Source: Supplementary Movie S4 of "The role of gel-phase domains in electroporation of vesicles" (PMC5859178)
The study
The authors apply electric pulses to giant unilamellar vesicles (GUVs; cell-sized artificial lipid bilayer spheres, no living cells) made of fluid-phase lipid (DPhPC), gel-phase lipid (DPPC) or mixtures of both, and test how gel-phase domains affect the membrane's response.

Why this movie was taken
It shows one binary GUV, 20 mol% DPPC and 80 mol% DPhPC, given its third 500 µs pulse at 29 V/mm. Pulses are about 5 min apart. The GUV holds sucrose and sits in glucose between two electrodes, which gives contrast in bright field. Before and after the pulse it is imaged in fluorescence, with labels in the frames marking the mode and scanning in z through the vesicle; during the pulse it is imaged in bright field. The dye DOPE-RhoB prefers fluid-phase membrane, so bright areas are fluid or mixed and dark patches are gel-phase domains. Images were captured at about 10 to 25 frames per second; playback is sped up 6.3 times. The movie opens with a title card. The movie's scale is not stated; the GUVs studied had radii of about 10 to 30 µm.

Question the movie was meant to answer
How do the membrane, the shape and contrast of the vesicle, and its gel-phase domains respond to the pulse, if at all?

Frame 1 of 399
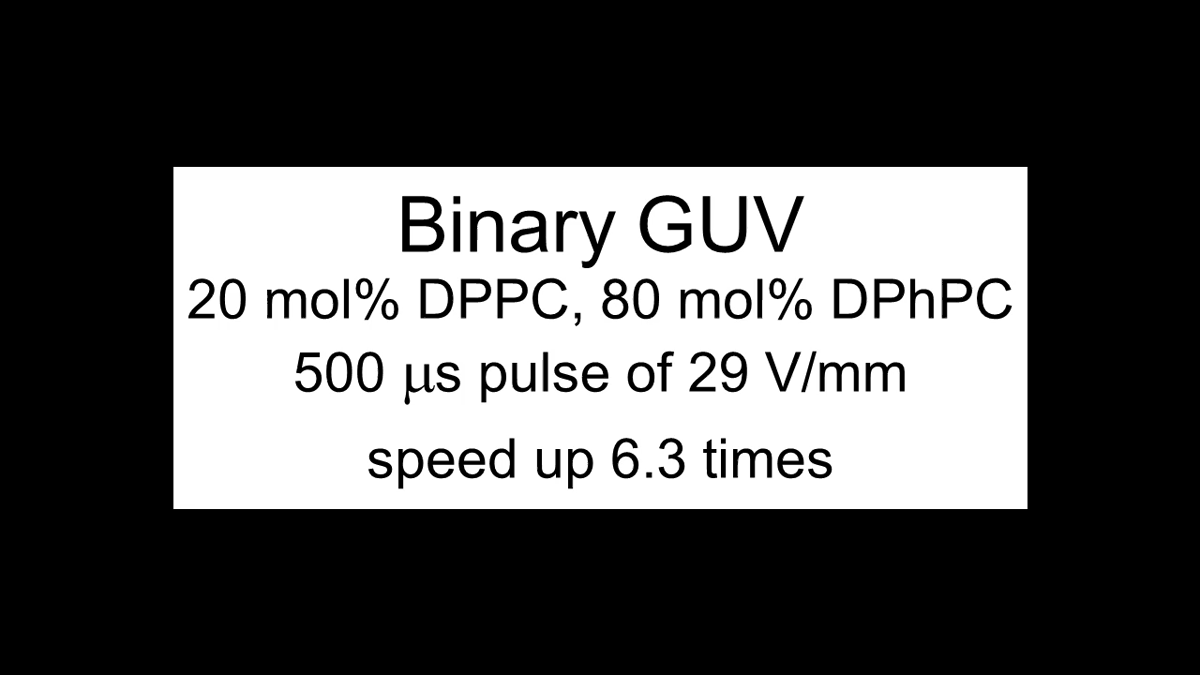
The system is a single cell-sized lipid bilayer enclosing sucrose in a glucose bath, with no cytoskeleton, proteins or metabolism, so any response must come from lipid mechanics and electrostatics alone. DPhPC, with its branched chains, stays fluid at room temperature, whereas DPPC, with straight saturated chains, packs into a stiff, viscous gel below about 41 °C. At 20 mol% DPPC, gel domains should sit as islands in a continuous fluid membrane, excluding DOPE-RhoB and so appearing dark.

The bilayer normally acts as a thin capacitor, nearly impermeable to ions and sugars. A field charges it most strongly at the poles facing the electrodes: for radii of 10 to 30 µm, 29 V/mm would induce at most roughly 0.4 to 1.3 V once fully charged. Fluid bilayers in other work typically porate near 1 V, so the pulse could open pores, probably in the fluid phase or at domain boundaries. Pores would let sucrose and glucose exchange, reducing bright-field contrast, and might cost the vesicle membrane area.

The frame is only the title card, confirming the composition and pulse, so the vesicle's present state is not yet visible. It has already received two pulses, so it may not be pristine.

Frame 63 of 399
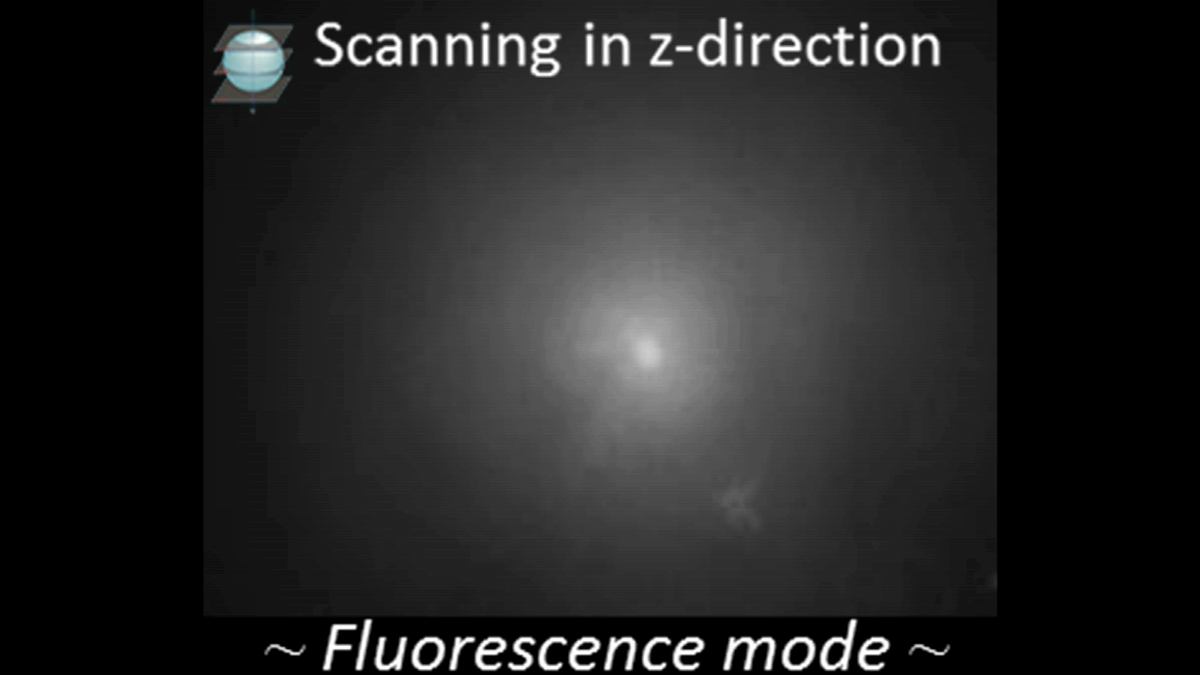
The vesicle is at rest, apparently before its third pulse, with its membrane holding DOPE-RhoB. The dye's broad, soft glow most likely comes from membrane above or below the focal plane, near one end of the z scan. No rim or dark patch is resolved yet, so neither the vesicle's size nor its gel domains can be judged, and the lack of dark areas does not mean that DPPC is well mixed.

A compact bright spot sits within the glow. It could be a dense lipid clump or small vesicle attached to the membrane, where several bilayers concentrate the dye, or simply light gathered from the defocused membrane. A fainter, star-shaped piece nearby is probably stray lipid. GUV preparations often carry such leftovers, and earlier pulses can also make a vesicle shed lipid, but this frame cannot tell these origins apart. Focusing through the membrane should show whether the spot belongs to the vesicle and where the gel lies.

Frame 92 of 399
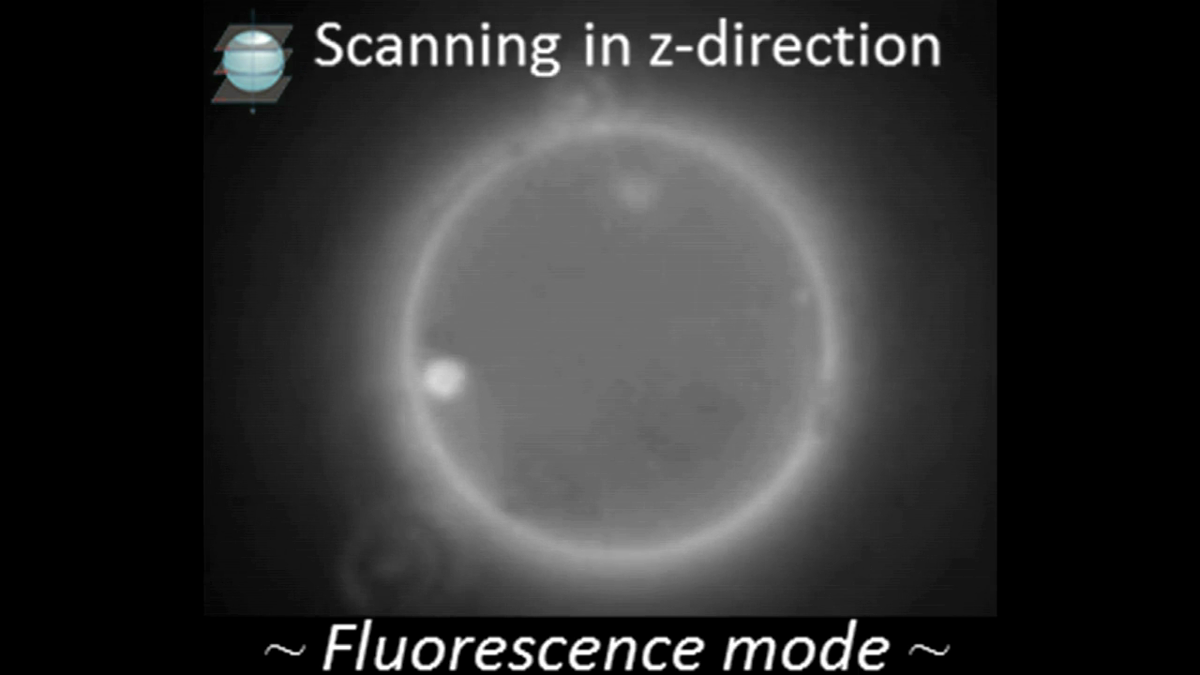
The vesicle is an intact, nearly spherical bilayer with separate gel and fluid phases. Its outline widens only because focus moves from one pole toward the equator; the vesicle itself is not swelling. The smooth, round contour shows that the membrane is closed after two pulses, with no obvious large undulations.

Several dark, irregular patches came into focus on one side of the vesicle, and one interrupted the bright rim as the focal plane crossed it. These are DPPC-rich gel domains excluding DOPE-RhoB, set in a continuous fluid membrane. Their ragged shapes fit a solid-like phase: fluid domains would normally round up under line tension, but gel resists flow. They now look faint because focus has passed them, not because they melted.

The earlier central bright spot gave way to a small ring, so it was probably light from the defocused polar cap. Two other compact bright bodies lie at or just inside the rim, probably small vesicles or lipid clumps, attached or enclosed.

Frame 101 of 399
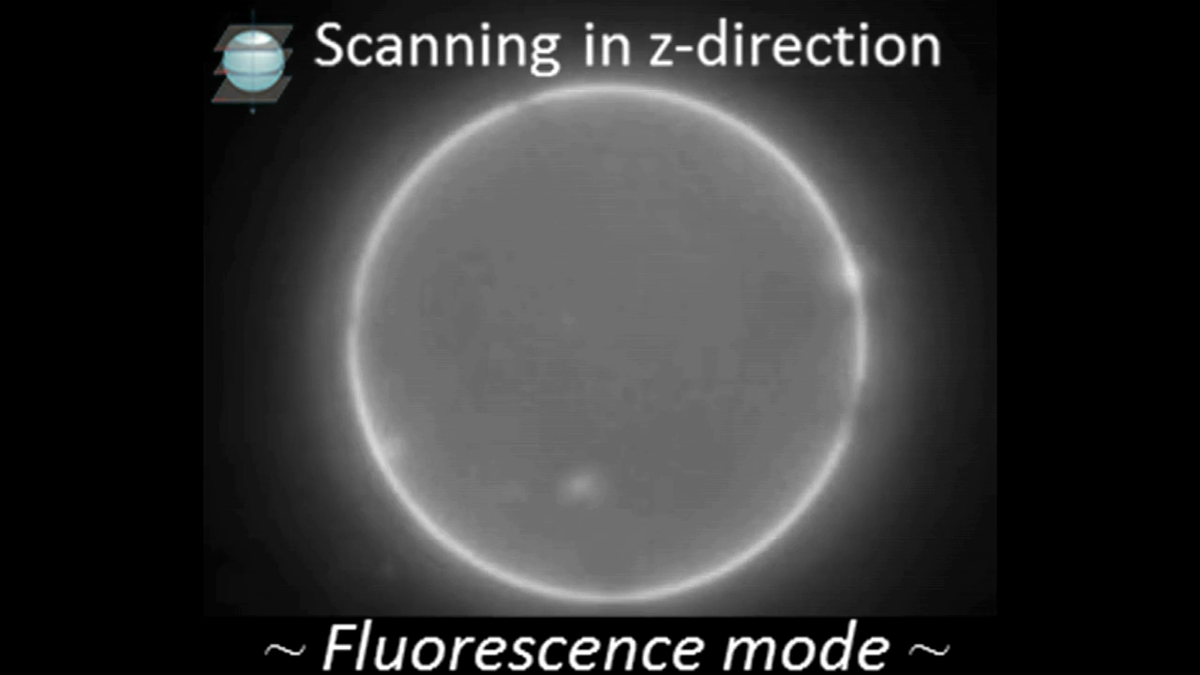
At rest, the vesicle is a closed, essentially spherical bilayer, with no lasting deformation from its first two pulses. Its membrane now gives a thin, sharp circle that has almost stopped widening, so focus is at or near the equator and this is roughly the vesicle's true size. The rim still shows short dim breaks, on one flank and then on opposite sides as focus moved. These are probably gel domains seen edge-on, spread over several latitudes. They are unlikely to be holes: the contour carries on smoothly across them, and line tension normally closes micrometre-sized pores in well under a second.

A very bright body came into focus against the rim, so it is probably attached lipid. An elongated one sharpened well inside the outline near the equatorial plane, where there is no membrane, so it is probably enclosed in the lumen. Other bright particles sat outside and are now out of focus.

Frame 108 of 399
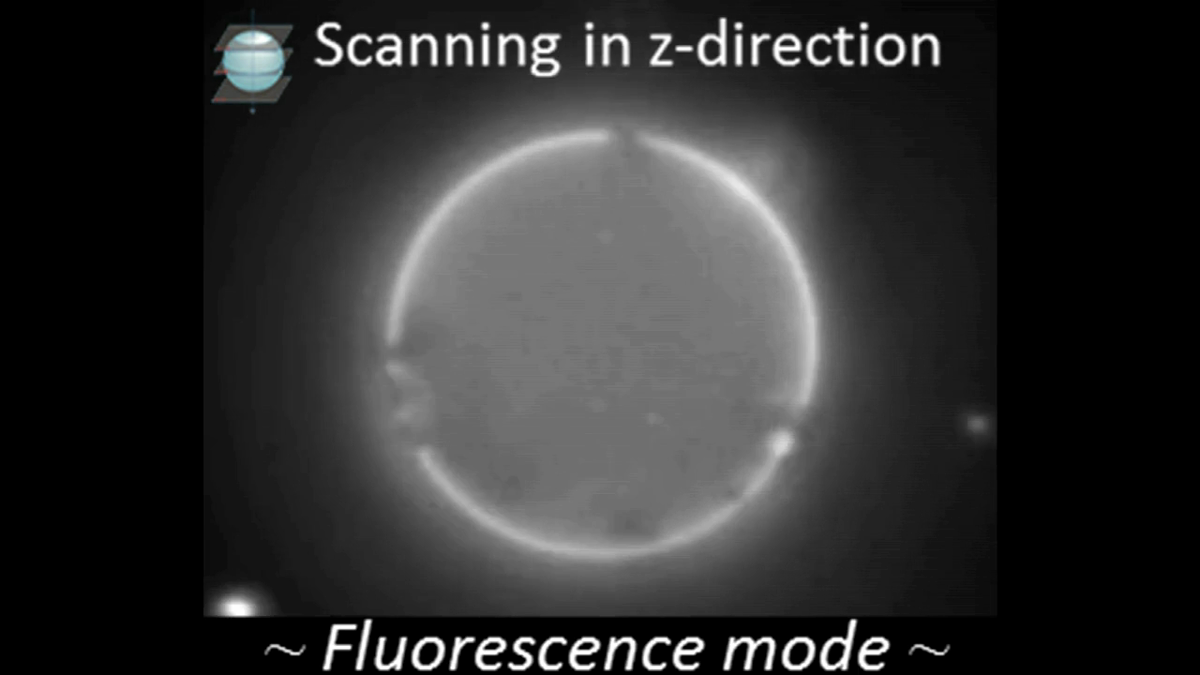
The vesicle has not shrunk; it is still at rest before the pulse, and focus has passed the equator into the opposite hemisphere. Its circle narrows in steps to about four-fifths of the equatorial radius while staying round, and new particles outside sharpen at the same time, as a focus shift would produce.

This hemisphere also carries gel. DOPE-RhoB is nearly absent from three sharply bounded stretches of the rim, one of them wide, with fluid membrane between them. The gaps lie on the same smooth circle, which supports dye-excluding DPPC-rich domains, rather than holes, spanning parts of a continuous bilayer. They occupy roughly a seventh of this slice, plausible for 20 mol% DPPC because gel lipids pack tightly, though one slice cannot give the total area. The wide gap holds faint curved strands, probably dye-bearing fluid membrane between or beside domains.

The elongated body faded as focus left it, consistent with being inside the lumen. A bright spot now borders one gap, probably attached lipid.

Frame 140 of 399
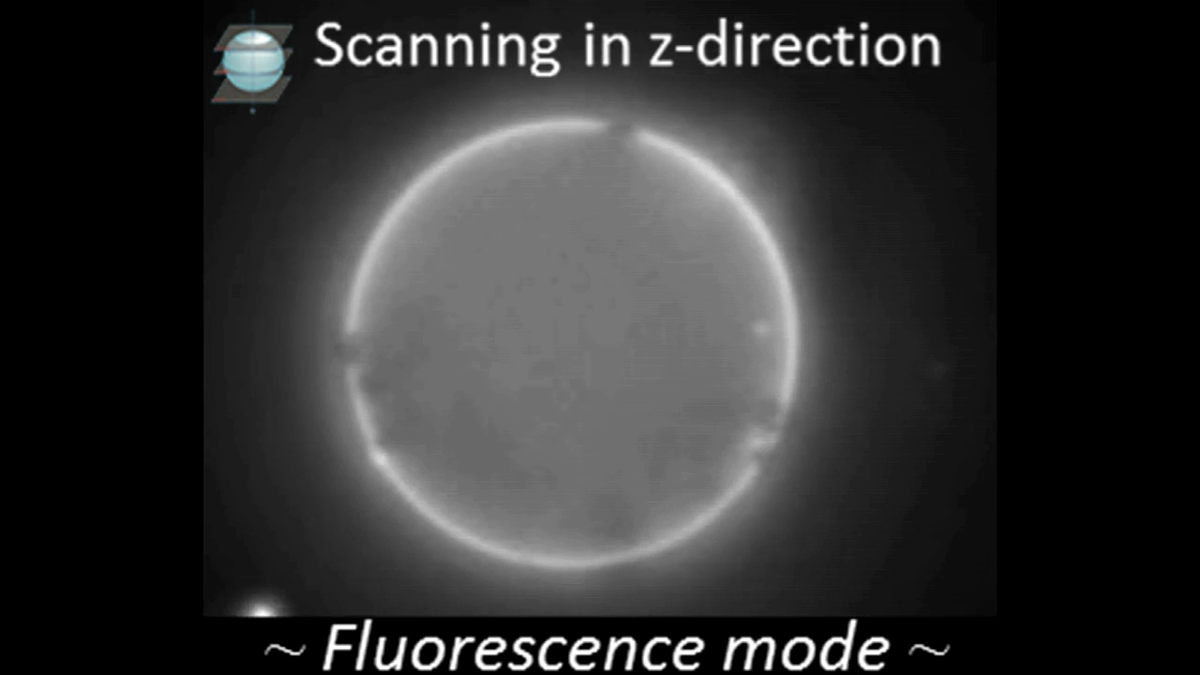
The vesicle stays at rest as focus runs to its far pole and back, so the collapse of its outline into a blurred ring and its re-expansion are optical, with no change in size. Near that pole a compact, irregular dark patch, about a seventh of the vesicle radius across, sharpens in the middle of the ring. It is most likely a DPPC-rich gel island seen face-on: it takes the same lobed shape on both passes, and the cap at the start of the scan showed no such dark centre.

The return pass matters because it revisits the same membrane. The ragged dark patches clustered on one flank, with bright material between them, reappear at similar small-circle sizes, and the lone notch opposite also returns with only a slight angular shift. This gel pattern therefore persists, without visible merging or melting, as expected for solid-like DPPC domains. The vesicle itself drifts slightly relative to nearby debris and may rotate a little.

Gel is unevenly distributed, so the earlier one-seventh estimate cannot be generalised. The spots bordering gaps may be small buds or folded fluid strips between domains, as well as attached lipid. This map is the pre-pulse reference.

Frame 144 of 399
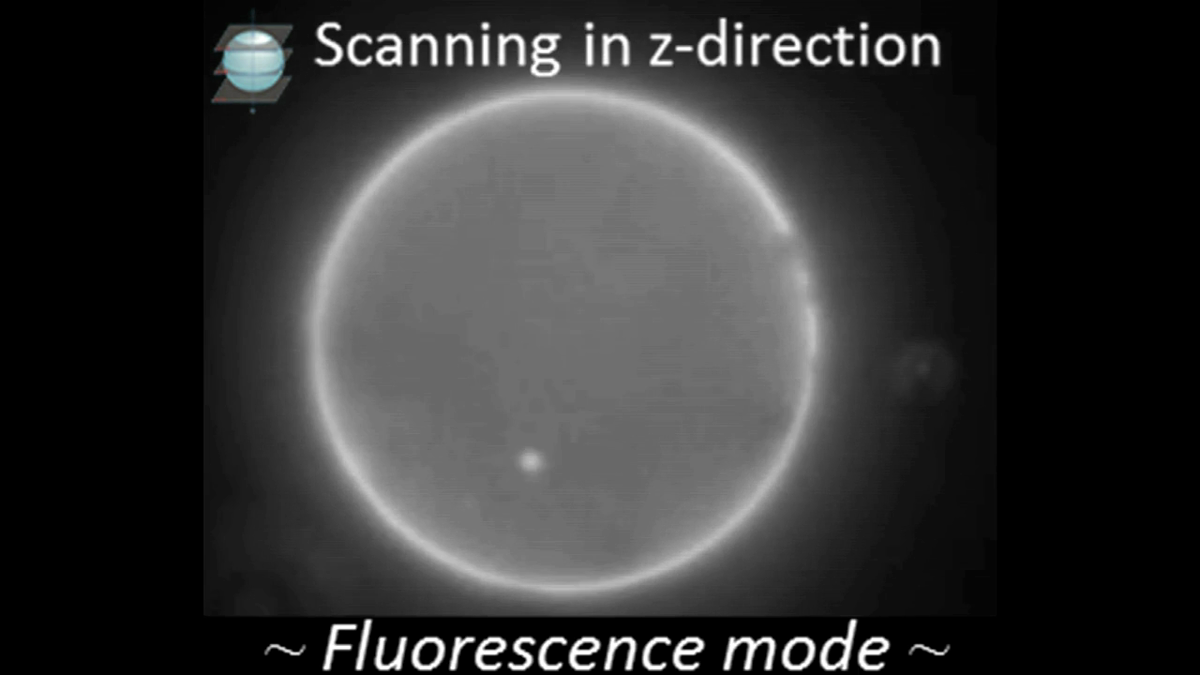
The vesicle is still at rest before its pulse. Focus is climbing back toward the equator, so the widening circle is geometry, not swelling, and the membrane stays round and closed.

The gel domains prove to be islands of limited height. One rim gap disappears at the first step, another comes and goes nearby, and two persist through several slices before the rim becomes almost continuous, with dim breaks only on one flank. Because external particles change focus in step, the membrane is probably passing from gel-rich latitudes to a mostly fluid belt, rather than its gel melting or pores resealing. If this last slice is near the equator, the most persistent gaps span at least about a tenth of the vesicle radius.

This belt matters if the electrodes lie in the image plane, since it would include the most strongly charged poles.

A compact bright spot sharpens well inside the outline, supporting an enclosed lipid body. It looks rounder than the earlier elongated one, so it may have turned, or be another.

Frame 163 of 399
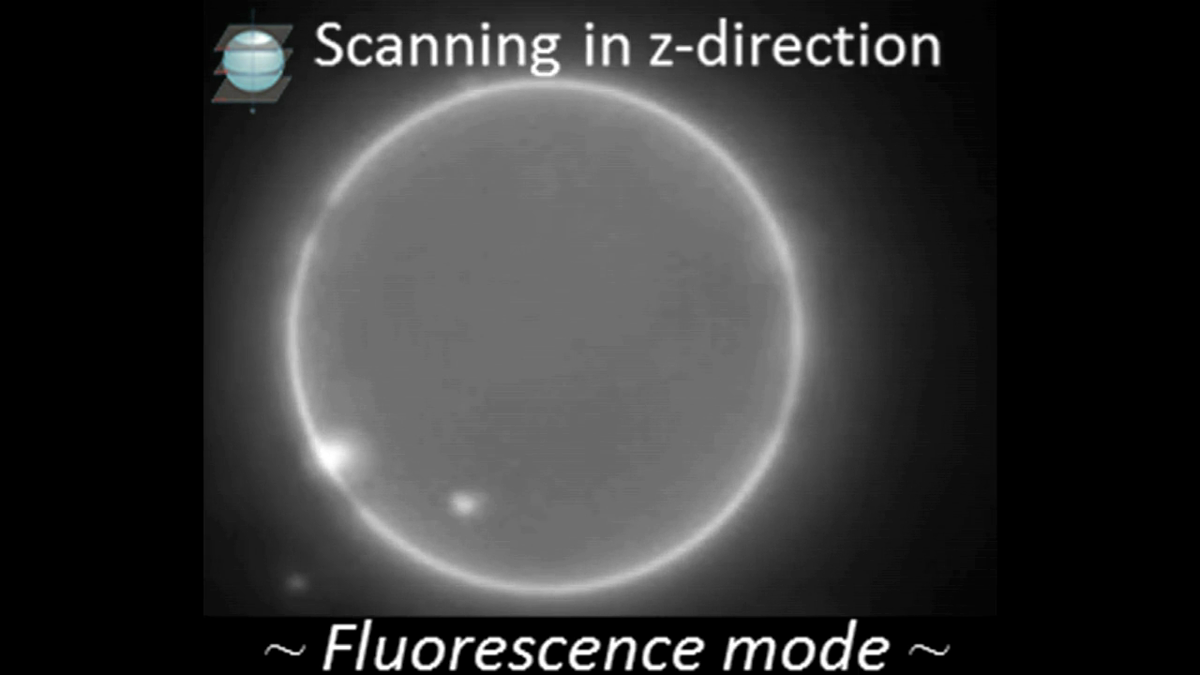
The vesicle is still resting before its pulse, as focus reaches the equator. The circle is only about 3% wider than in the last slice, which on a sphere means focus moved roughly a quarter of a radius, with no need for swelling.

The belt is less uniformly fluid than I suggested: narrow DOPE-RhoB gaps crossed the rim on both flanks and at a third site, then gave way to breaks elsewhere, leaving one dim notch near the attached body. These are probably small gel islands or domain tips at different latitudes, since solid DPPC would not appear and dissolve between slices. Most of the equatorial membrane is nevertheless fluid, so a pulse would find continuous fluid bilayer and many gel–fluid boundaries where pores could form.

The very bright body regained focus at the rim, supporting attachment there. Inside, the round spot blurred while a second, more elongated one sharpened nearby, so the lumen probably holds at least two lipid bodies.

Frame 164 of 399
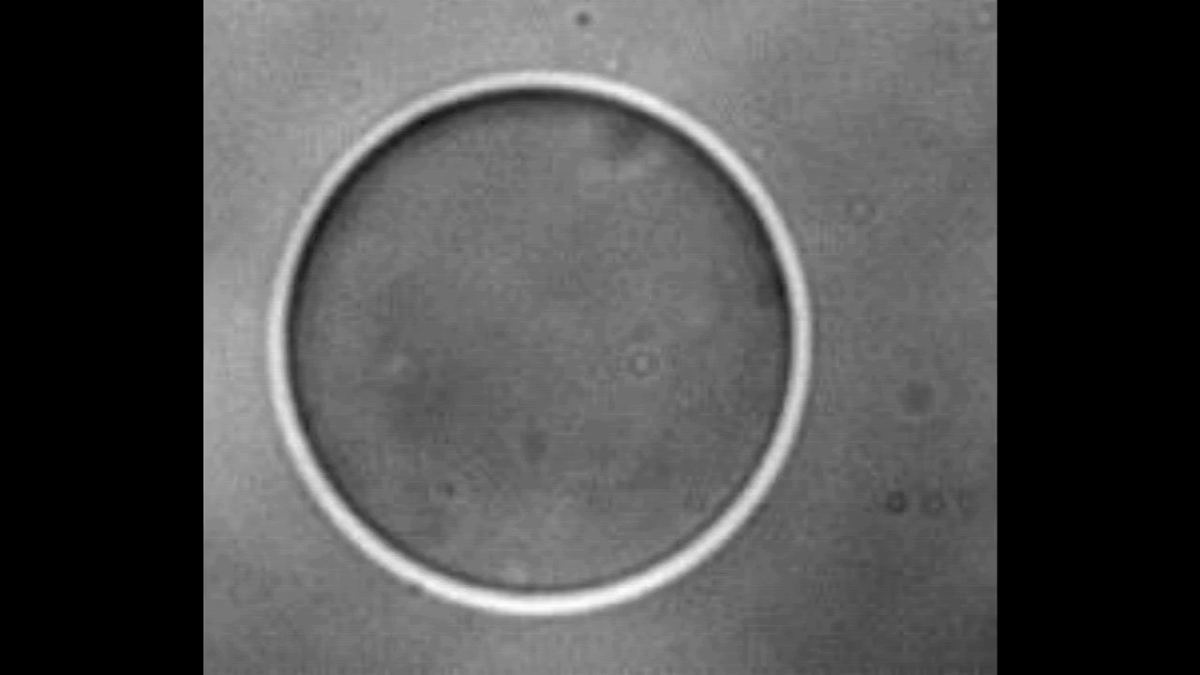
The vesicle still holds its sucrose against the outside glucose, which shows that its bilayer is working as a sealed barrier before the third pulse. Imaging has switched to bright field, where contrast comes from sucrose refracting light more strongly than glucose. The lumen looks somewhat darker than the bath inside a continuous bright halo, so any pores opened by the first two pulses must have resealed before the sugars fully mixed. Some sucrose may still have been lost, since no unpulsed reference is shown.

The membrane is round, equally wide in both directions, so no field-driven deformation is visible yet. The halo's outer edge lies about 7% wider than the DOPE-RhoB rim, but its inner edge nearly matches it, so this is optical rather than swelling.

The gel domains are now invisible because a bilayer a few nanometres thick adds little contrast without dye. The bright attached body is also inconspicuous, perhaps because it is thin lipid or out of focus. This contrast and shape are the baseline for the pulse.

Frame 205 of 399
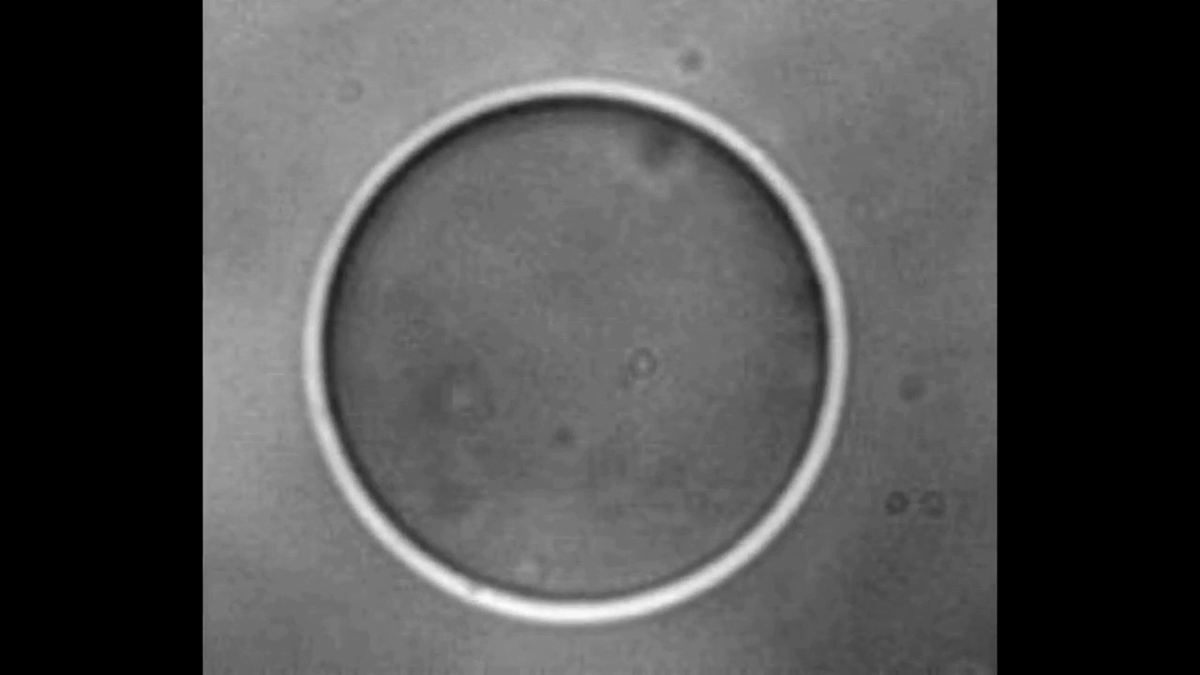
The vesicle remains a sealed, relaxed sphere, and nothing in this interval can be assigned to the pulse. Its diameter changes by less than 1%, it stays equally wide in both directions, and its halo and darker lumen persist, so there is no measurable loss of membrane area and no obvious sugar leak. No gap opens in the rim. A 500 µs pulse is far shorter than the time between camera images, so a brief deformation or small, fast-resealing pores could still escape notice.

The vesicle does drift steadily, by about 7% of its diameter. A free particle outside travels roughly three times as far the same way, which suggests weak bath flow; the sucrose-filled vesicle is denser than glucose and probably lags because it rests near the chamber floor. A speck by the lower rim comes to overlap it, more likely a passing particle than a membrane defect. Faint bodies over the lumen shift by different amounts, so some may move freely within it.

